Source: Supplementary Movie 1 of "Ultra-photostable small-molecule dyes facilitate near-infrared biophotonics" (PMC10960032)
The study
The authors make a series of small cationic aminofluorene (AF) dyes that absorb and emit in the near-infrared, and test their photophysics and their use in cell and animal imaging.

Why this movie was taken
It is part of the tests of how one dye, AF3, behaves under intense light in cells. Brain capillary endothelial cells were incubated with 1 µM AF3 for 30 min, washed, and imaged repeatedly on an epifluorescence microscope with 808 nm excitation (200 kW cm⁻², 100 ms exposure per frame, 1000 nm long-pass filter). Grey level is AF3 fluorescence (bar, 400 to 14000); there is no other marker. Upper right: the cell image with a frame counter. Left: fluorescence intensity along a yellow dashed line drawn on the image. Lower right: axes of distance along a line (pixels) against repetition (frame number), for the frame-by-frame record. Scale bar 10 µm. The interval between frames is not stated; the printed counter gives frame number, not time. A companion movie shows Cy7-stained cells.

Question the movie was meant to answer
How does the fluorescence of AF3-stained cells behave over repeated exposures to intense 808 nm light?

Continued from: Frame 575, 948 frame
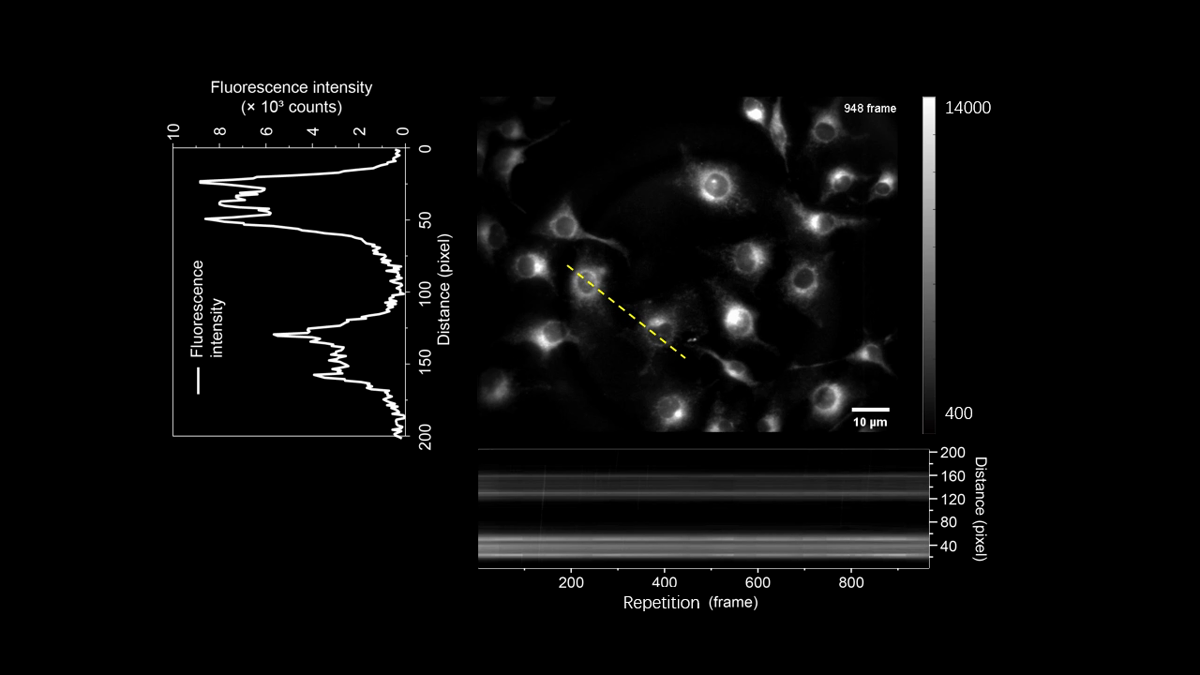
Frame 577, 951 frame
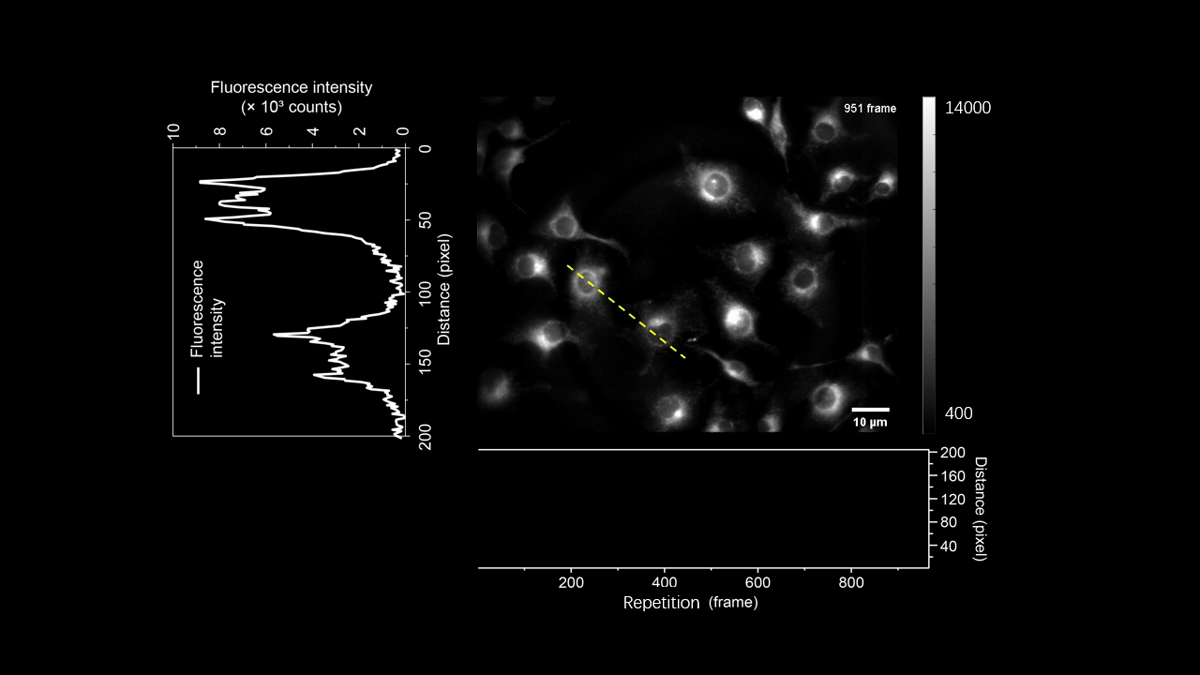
AF3 does not visibly change over these last three exposures, about 0.3 s of added illumination. The perinuclear caps, nuclear rims and fine processes in the cells keep the same brightness and pattern, and no cell rounds, blebs or retracts. The frame-by-frame record has vanished, but this cannot be sudden bleaching or dye release, because the cells it was drawn from are still fluorescent; the plot has simply been cleared from the display.

The movie therefore ends with AF3 retained inside the cells and most cells still giving about 80–90% of their starting fluorescence after about 95 s of summed exposure. Most of the loss came in the first 300 to 400 exposures, so AF3 probably bleaches little under sustained light, although focus and laser output were not independently controlled. Whether the cells are still alive remains outside what it shows.

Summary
These brain capillary endothelial cells took up AF3, a small cationic dye, before the movie began. At frame 1 they hold it around the nucleus, often in a one-sided cap, with thinner staining toward the cell edge and in fine processes. The pattern suggests internal membranes, with rims fitting nuclear envelope or adjoining ER. Membrane potentials or direct membrane binding could retain the dye; the movie cannot separate them.

AF3 keeps this distribution throughout but is not perfectly constant. Most cells dim by about 5–10% in the first 83 exposures and 10–20% by about frame 400, then hold level. A rise of a few percentage points near frame 885 and a small dip by 948 accompany sharper and softer nuclear rims, so they are probably focus or illumination changes. By frame 951 the cells have received about 95 s of summed exposure; elapsed time is unknown because the frame interval is not given. No cell visibly rounds, blebs or retracts, and dye does not spread between compartments. AF3 therefore probably resists photodestruction, although viability was not tested.

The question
AF3-stained cells keep most of their fluorescence over about 950 exposures to intense 808 nm light: typically 80–90% remains, without visible redistribution. Two cells toward the sides of the field lose 25–30%, perhaps because illumination is uneven. The frame-by-frame record agrees, with the bright cell's band falling about 18% and the dim cell's about 20% by frame 410 before levelling off.

In the companion movie, Cy7-stained cells fall to roughly 37% of their starting display signal at the next frame and 20% at the one after. AF3 is thus far more stable than Cy7 as shown, provided that excitation was the same.

The cause of AF3's early fade is only partly answered. Bleaching of a photolabile fraction is probable, but laser drift and focus were not independently controlled, and the brightest caps are saturated, which hides some loss. The intensity curve is the first-exposure profile, not a time course. The empty record at 951 is a cleared plot, not dye loss.

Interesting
1. AF3 forms one-sided perinuclear caps and nuclear rims in many cells. It may mark mitochondria, ER, Golgi or lysosomes. I am confident of the pattern but not of the organelle. Co-staining would identify it, and depolarising mitochondria would test whether potential holds the dye.

2. The grain of the cytoplasm keeps nearly the same pattern from frame 1 to 951, at least 95 s; the one clear shift is about 0.6 µm, by a round body beside a nucleus. In other live cells mitochondria and vesicles often move further within a minute. The cells may be stressed or fixed, and the paper's files mention both live-cell imaging and a fixed cell environment. I am confident of the immobility, since it persists in fine detail, but not of its cause. Viability and membrane-potential probes, plus unilluminated controls, would help.

3. One strongly stained cell keeps a bright spot within its nuclear outline from frame 1 to 951. It could be a nucleolus binding cationic dye, or cytoplasmic dye above or below the nucleus. The spot's persistence is clear; its position in depth is not. Optical sections with a nucleolar marker, and RNase treatment after fixation if the dye survives it, would distinguish these.

